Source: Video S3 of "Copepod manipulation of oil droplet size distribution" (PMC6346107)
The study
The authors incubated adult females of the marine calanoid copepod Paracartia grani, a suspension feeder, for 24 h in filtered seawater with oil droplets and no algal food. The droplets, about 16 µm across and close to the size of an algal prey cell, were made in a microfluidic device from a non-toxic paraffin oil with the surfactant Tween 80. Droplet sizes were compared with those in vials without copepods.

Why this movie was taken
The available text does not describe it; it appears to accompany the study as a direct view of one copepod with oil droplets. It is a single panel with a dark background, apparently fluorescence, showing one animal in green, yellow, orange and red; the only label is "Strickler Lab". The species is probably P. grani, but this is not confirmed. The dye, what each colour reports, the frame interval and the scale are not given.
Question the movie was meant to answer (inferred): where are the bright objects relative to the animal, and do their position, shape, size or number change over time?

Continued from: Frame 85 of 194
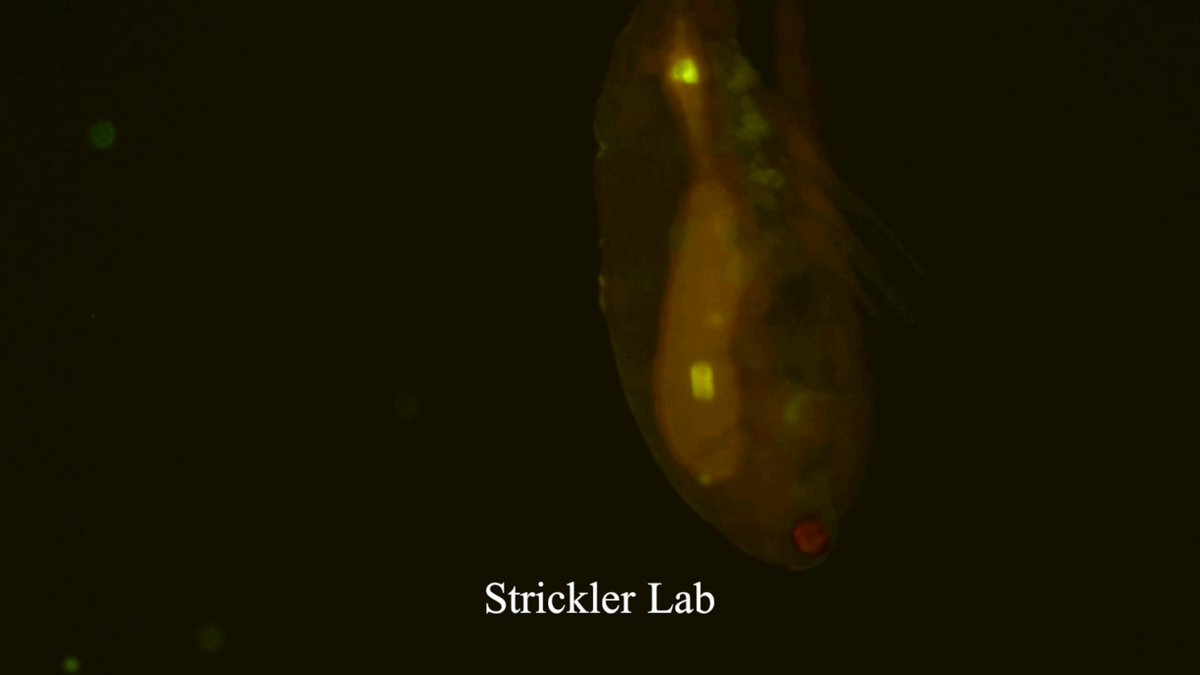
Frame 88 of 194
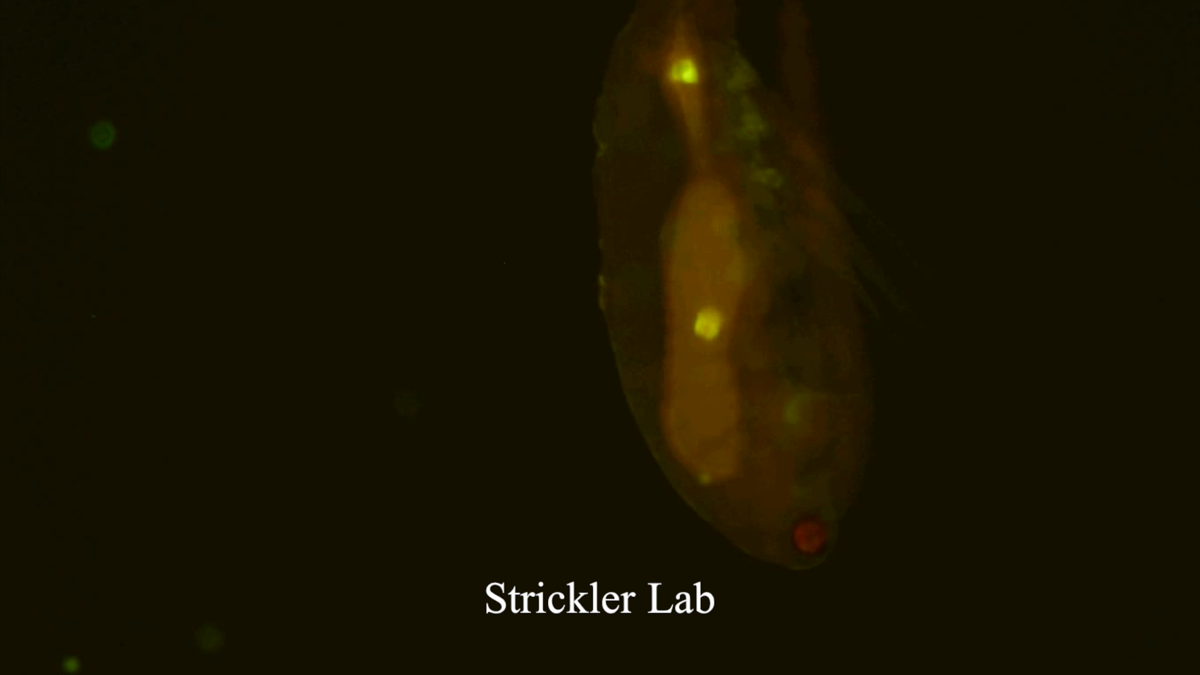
The midgut has swung back into a tailward stroke. Its tailward half, tapered before, has refilled into a rounded bulge, while the front chamber has slimmed slightly and the ventral wall has drawn in just headward of the droplet. Probably the posterior wall relaxed as muscle around the middle and front tightened, sending fluid back toward the tail. The droplet rode with it to the level of the faint spot, which it now covers, close to where earlier tailward strokes ended.

The droplet is a single compact, nearly round body again, so it has not visibly broken up. It is slightly wider than the streak was, so brief, mild stretching cannot be excluded by width alone, but the streak's blunt ends and straight parallel edges still favour motion blur. The posterior pair held its place, so the copepod is still mixing this oil rather than visibly passing it on.

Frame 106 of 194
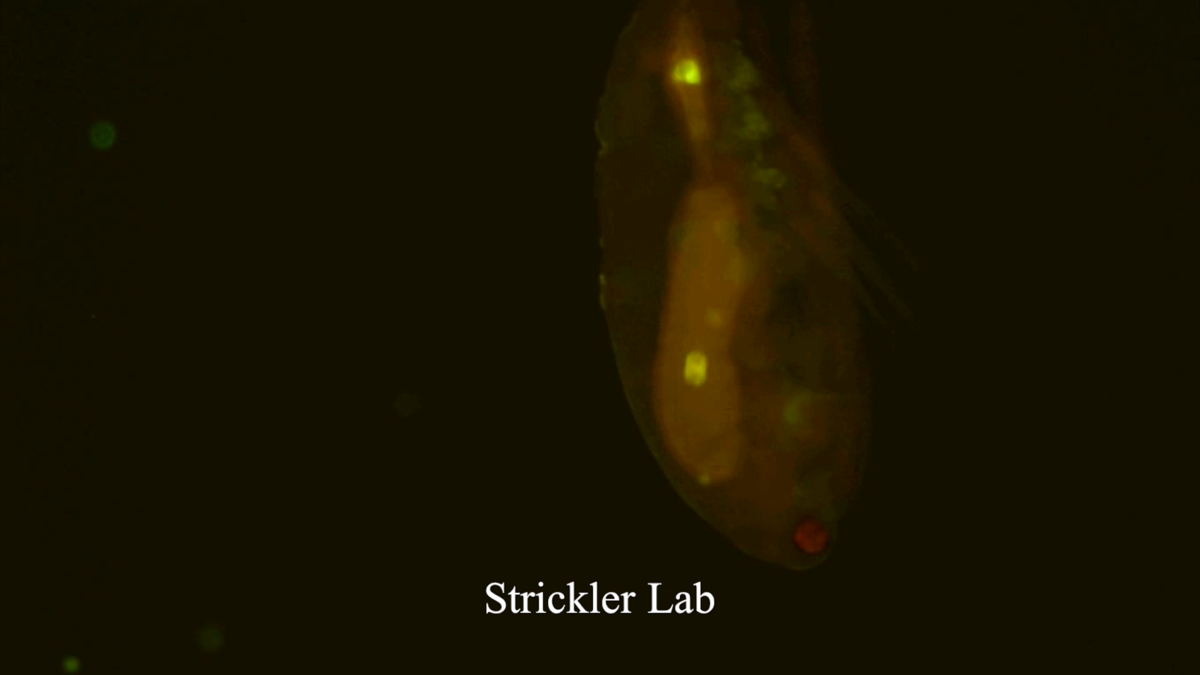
The midgut is still mixing in a regular cycle and has just sent its contents headward again. Twice the droplet started near the fixed faint spot, was swept headward as a streak, then came back as a compact round body; now it lies headward of the spot once more. The wall moves in step: the tailward half narrows while the front chamber fills on headward strokes, then refills as the front slims on the return. Opposite ends of the gut are therefore probably squeezing alternately, driving fluid to and fro.

Both returns carried the droplet slightly tailward past the faint spot, so that spot is not a fixed turning point, as I suggested earlier. The first streak had two bright-rimmed ends joined by a dimmer band, then became one round droplet of about its usual width. That fits one droplet slowing at each end of its path during exposure, not division. The posterior pair held its place, so repeated mixing has produced neither visible breakup nor onward transit.

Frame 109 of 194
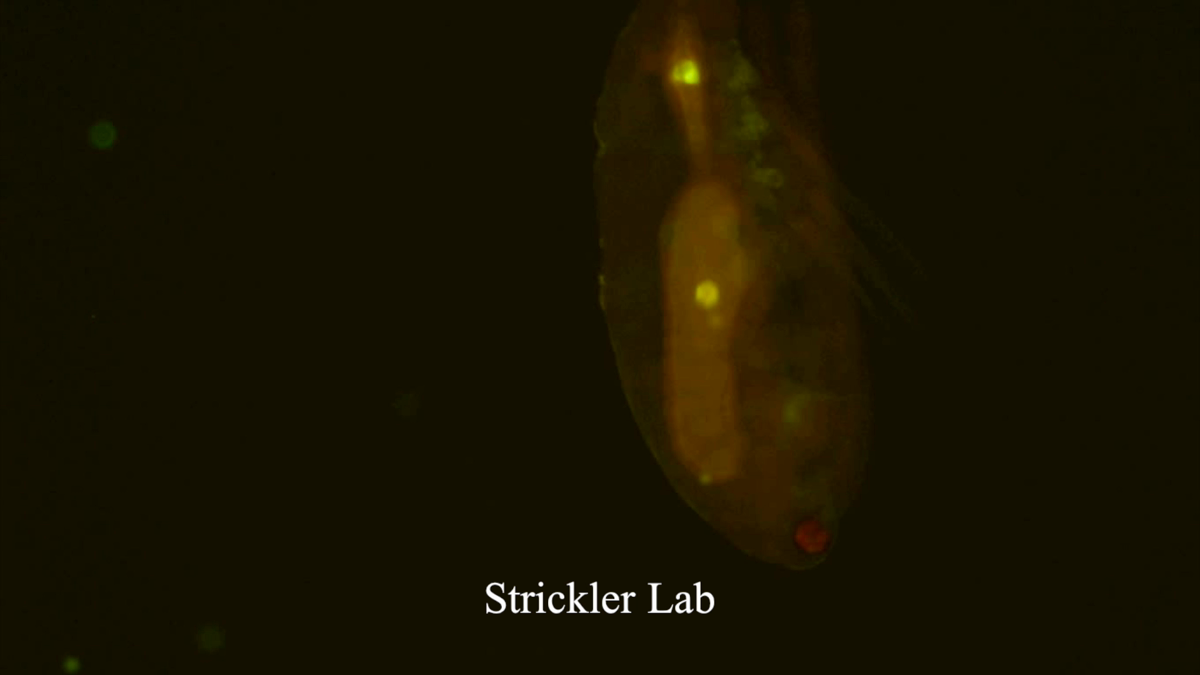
The midgut has completed another tailward stroke. Its head end has slimmed to a straight-sided tube while the tailward end has swollen into a rounded bulge, so the front wall is probably squeezing as the rear wall relaxes to take the displaced fluid. The droplet rode this flow from the front half to just tailward of the faint spot, which stayed put. This is the third recent return to end slightly beyond the spot, so the strokes are now fairly consistent in reach.

The droplet, two bright ends in the last view, is again one round body of about the same width, so the doubled look was motion, not division.

The junction between the bulge and the thin posterior gut stayed narrow even as the bulge filled. A closed or tightly held junction would probably turn the flow back and keep the droplet in the midgut, which would explain why strong strokes give mixing without visible transit. The posterior pair did not advance.

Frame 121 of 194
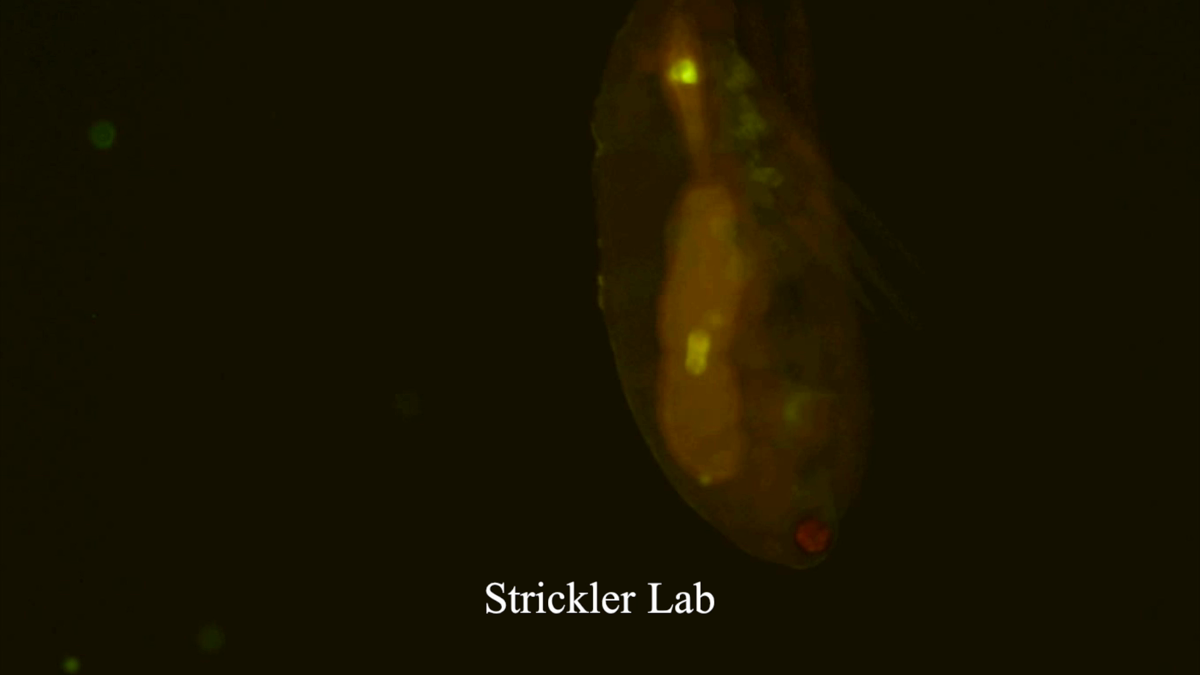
The midgut has run through a full cycle and begun another, again sending its contents toward the head. The droplet was swept headward as a long streak, returned as a round, bright-rimmed body, drifted slowly to the level of the faint spot, and is now farther headward. The tailward half tapered as the front filled, then refilled on the return. A waist then formed just headward of the spot and has stayed there while the front chamber swells and the tailward half slims, probably as muscle in the posterior wall squeezes fluid through it.

The droplet now lies at this waist, yet the lumen there is roughly three times its width. The walls therefore do not appear to pinch the oil directly; any deformation would have to come from shear in the fluid, which surface tension in so small a droplet probably resists. Its short, two-ended shape resembles the streak that rounded up earlier, so motion blur remains likelier than breakup. The posterior pair did not advance.

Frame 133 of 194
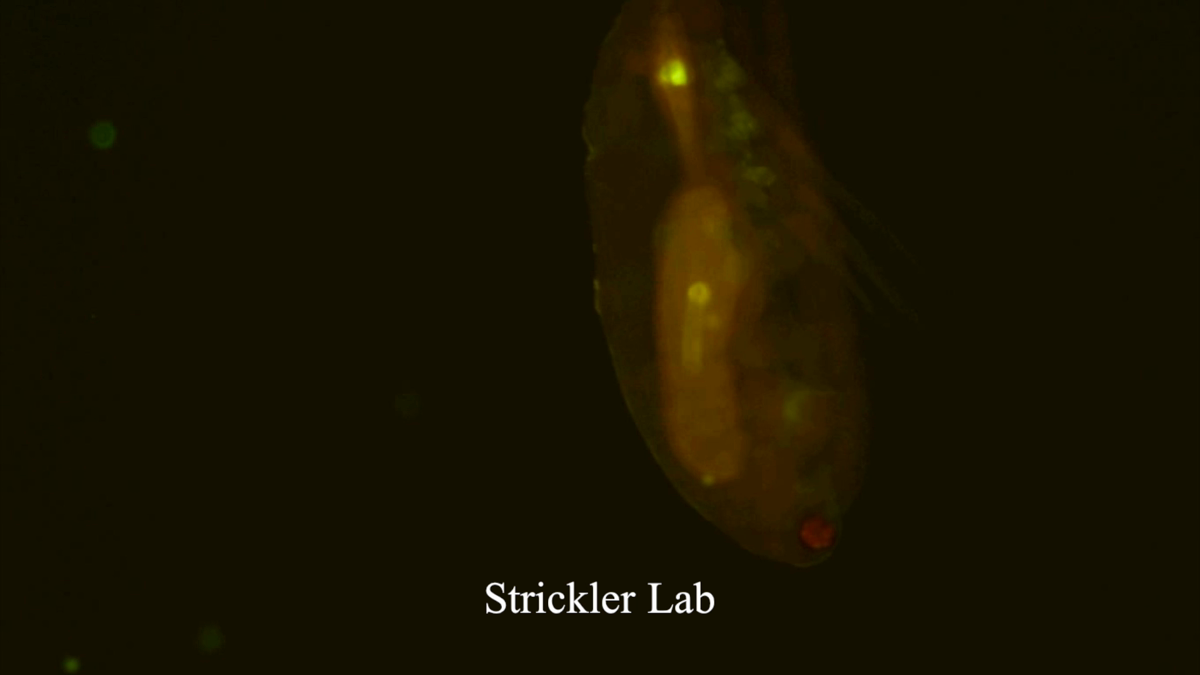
The midgut has completed another full mixing cycle and ends on a tailward stroke. First the waist tightened just headward of the faint spot and the tailward half refilled, carrying the droplet back level with the spot. The waist then opened, the tailward half tapered, and the droplet passed headward. Now the tailward half has widened again, leaving the gut almost a plain tube, and the droplet lies slightly tailward of the spot. The waist is thus a temporary contraction, probably circular muscle tightening and relaxing, not a fixed constriction.

Twice the droplet appeared as a complete bright-rimmed ball with a dim streak of nearly its own width on the headward side. The first streak vanished, leaving one body of the usual size, so it was not shed oil; each probably records a fast stroke ending in a pause. The longer second streak suggests a stronger stroke.

The body also pivoted slightly, and the posterior pair shifted with it, so there is still no visible transit or breakup.

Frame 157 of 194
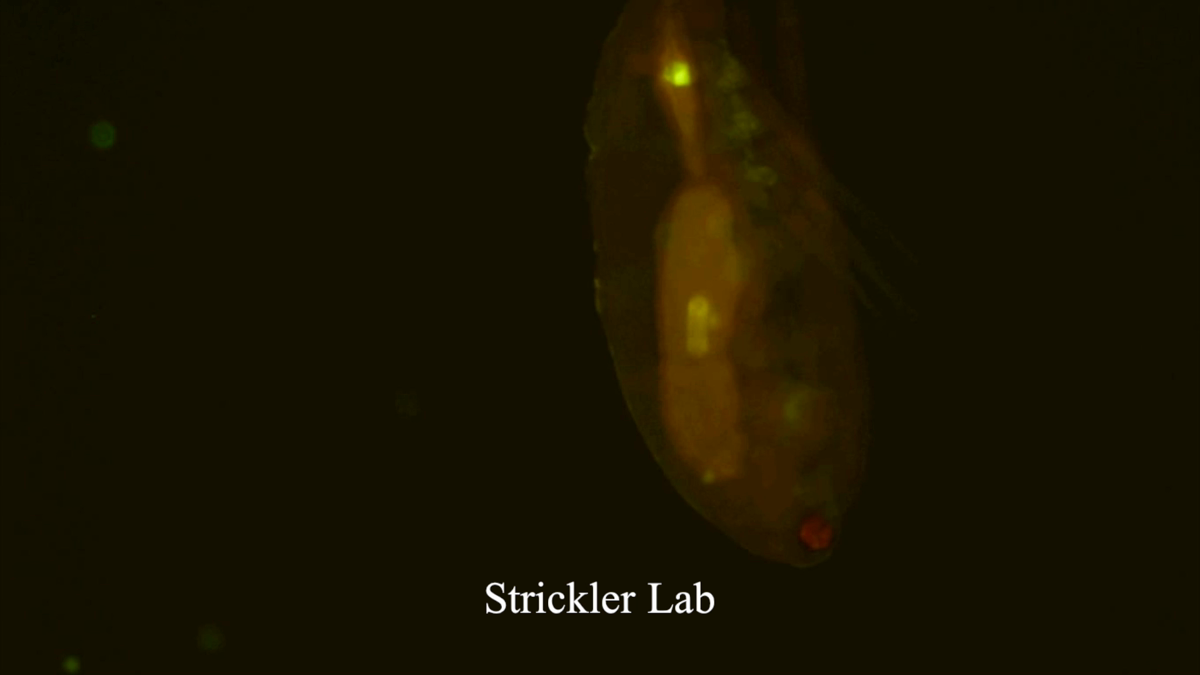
The midgut still mixes its contents, but with a quieter spell between stronger strokes. The droplet first went headward from its stroke-end position and settled as a round, bright-rimmed body just headward of the fixed faint spot, beside the waist. It was found there twice in a row, then smeared over about two of its diameters and came back round close by, with the gut shape nearly unchanged. The strokes therefore probably became short rather than stopping, although sampling the same phase of a repeating cycle could look similar.

The waist then opened and the tailward half slimmed as the droplet made a short headward excursion. The waist re-formed as the droplet returned, and the next stroke carried it tailward to the spot. Now the tailward half is wide, and the droplet smears from just tailward of the spot to the waist; one blurred image does not give its direction.

The glow inside the posterior gut has lengthened toward the midgut, filling much of the thin stretch that was dim before, while the tissue beside it has not brightened. Posterior contents may be spreading headward, some midgut fluid may have passed the junction, or that stretch may have turned into better view.

The droplet rounded up after each earlier streak, so breakup remains unsupported. The posterior pair looks more merged, but its shift is small and the body there moved too, so this may be a change in viewing angle rather than coalescence or transit.

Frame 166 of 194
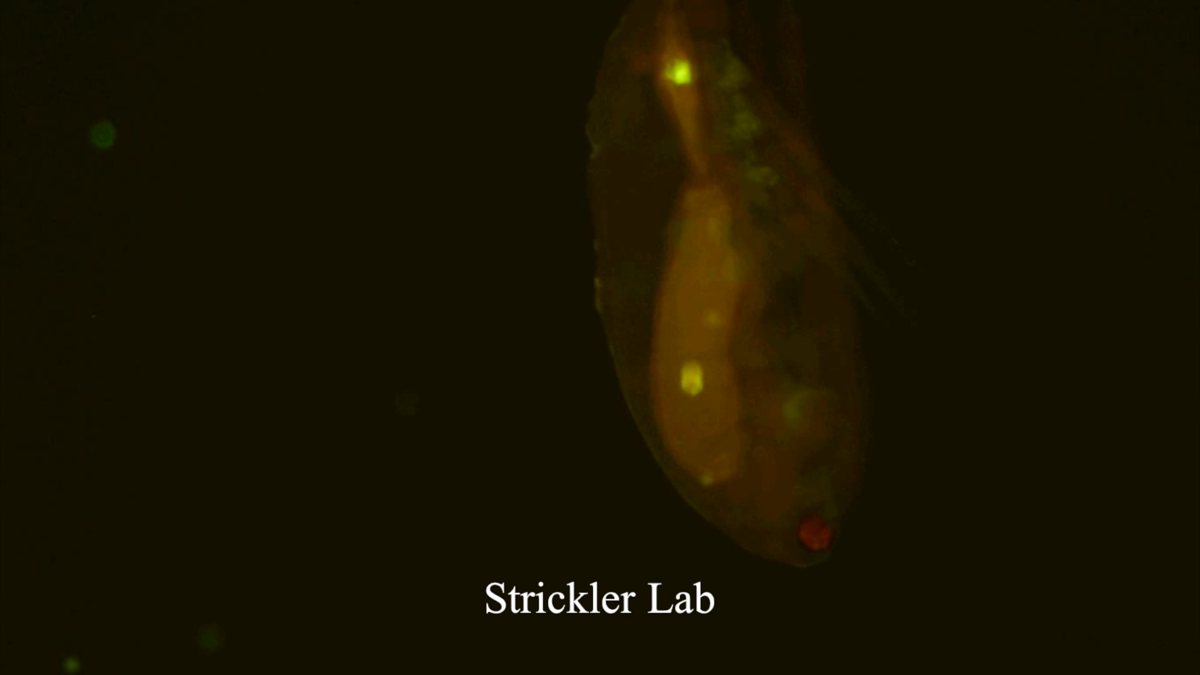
The midgut has returned to strong, regular mixing, with its two halves filling alternately. The droplet was swept headward, returned to just tailward of the fixed faint spot, then was carried headward again. On each headward stroke the tailward half narrowed and the front half swelled, with the waist opening a little; the return reversed these changes. Probably the posterior wall squeezes and relaxes in turn with the front wall.

Both headward positions nearly coincide, and the droplet keeps to almost the same lane beside the spot. At this small size viscosity probably dominates the flow, so a stroke that simply reverses would undo much of its own stirring. Useful mixing may then depend on differences between the outward and return squeezes.

The droplet rounded up at its usual width between strokes, so it appears intact. The posterior pair has not advanced, but the glow in the posterior gut now reaches almost to the junction with the midgut, so contents there are probably shifting even though no droplet has passed.

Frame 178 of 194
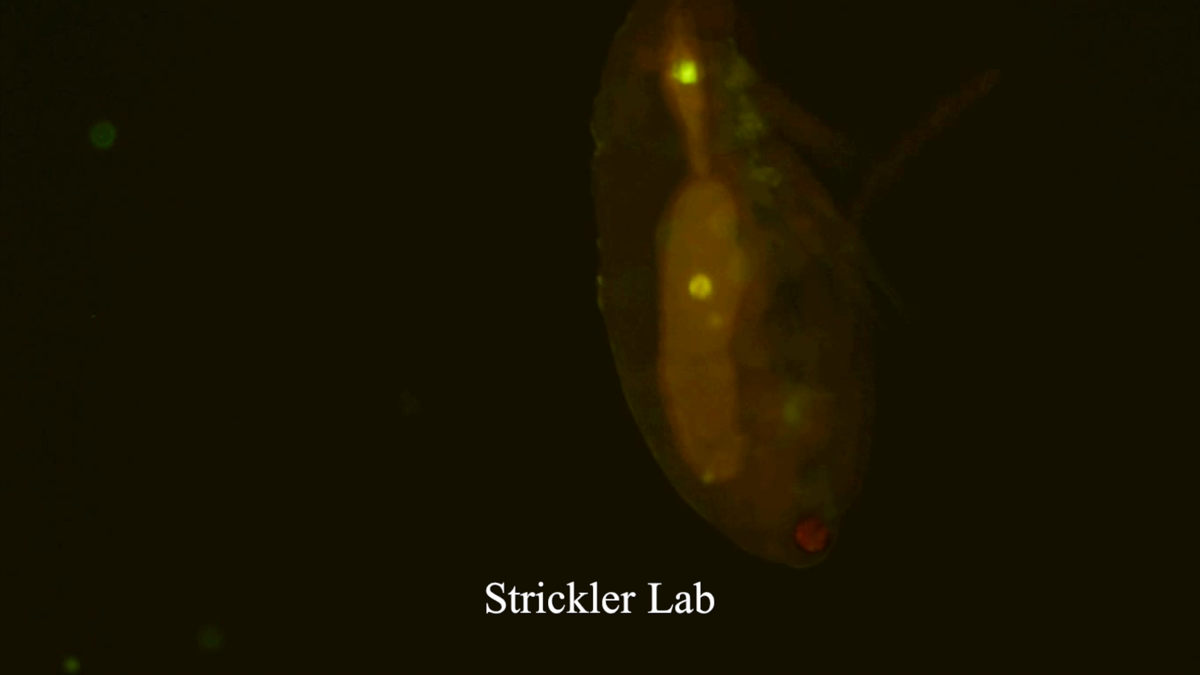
The midgut has driven another full mixing cycle and ended on a tailward stroke. The droplet came back just tailward of the faint spot, went headward again, then returned to more than its own diameter tailward of the spot. During the final return the front half narrowed, creases formed along it and the tailward end filled out, so circular muscle in the front wall is probably pushing fluid into a relaxing rear chamber. The droplet at first changed ends from each recorded image to the next, which is the fastest alternation this recording can show, so quicker strokes could be hidden.

The droplet briefly trailed a dim streak on its headward side, then continued tailward as one bright-rimmed ball of unchanged width. That again fits fast motion followed by slowing, not shed oil.

The swimming leg has swung out from its folded position again, together with the longer rod-like appendage, which now stands clear of the leg's tip, and the body has pivoted slightly, probably from the water's reaction. Gut strokes ran before this swing, so they do not depend on it. The posterior pair moved only with the body. The glow in the posterior gut stays extended toward the junction, so no droplet has passed but the contents there are not fixed.

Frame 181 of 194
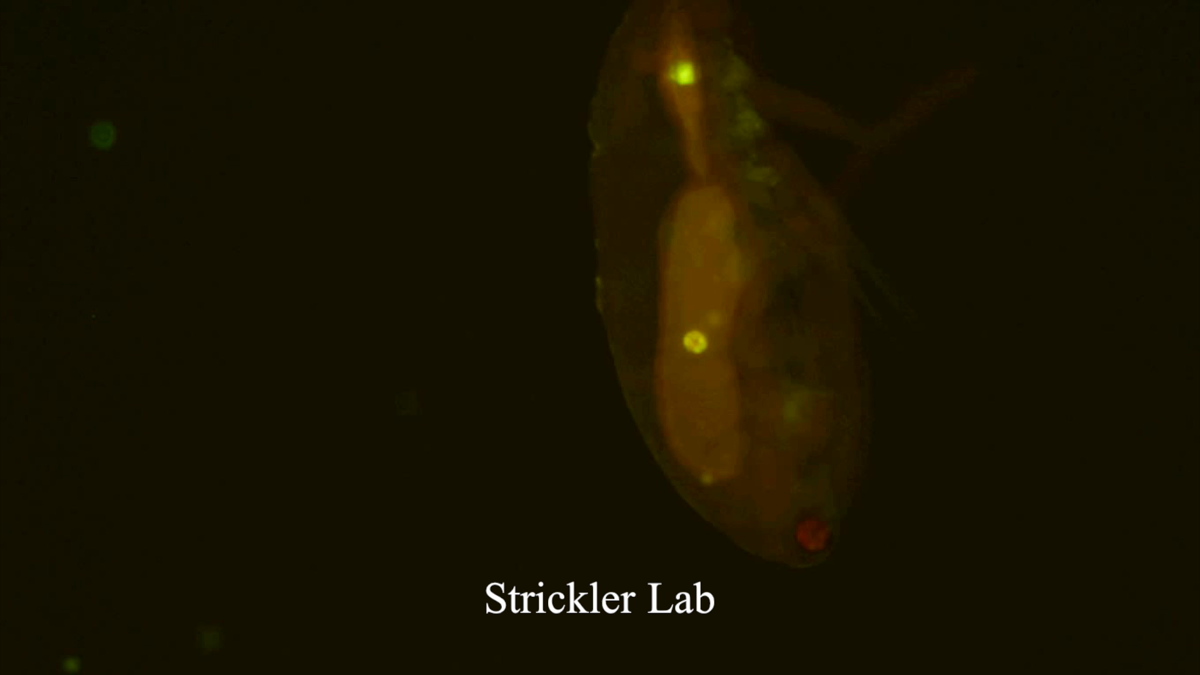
The midgut has reversed again and is sending its contents headward. Its tailward end, a rounded bulge before, has narrowed slightly, while the creased front half has filled into a smoother, wider chamber. Probably the posterior wall is squeezing as the circular muscle of the front wall relaxes, which would also explain why the creases faded. The droplet rode this flow from tailward of the faint spot to headward of it, a little over two of its own diameters, while the spot stayed put. The whole reversal took place between two successive recorded images, so its true speed cannot be read from the movie.

The droplet is now sharply round, with a bright rim, dim centre and unchanged width, so it was probably moving slowly at this moment and remains intact. The leg is still extended, and the rod-like appendage has moved closer to the body so that it again crosses the leg's tip. The posterior pair moved only slightly with the body, without visible transit.

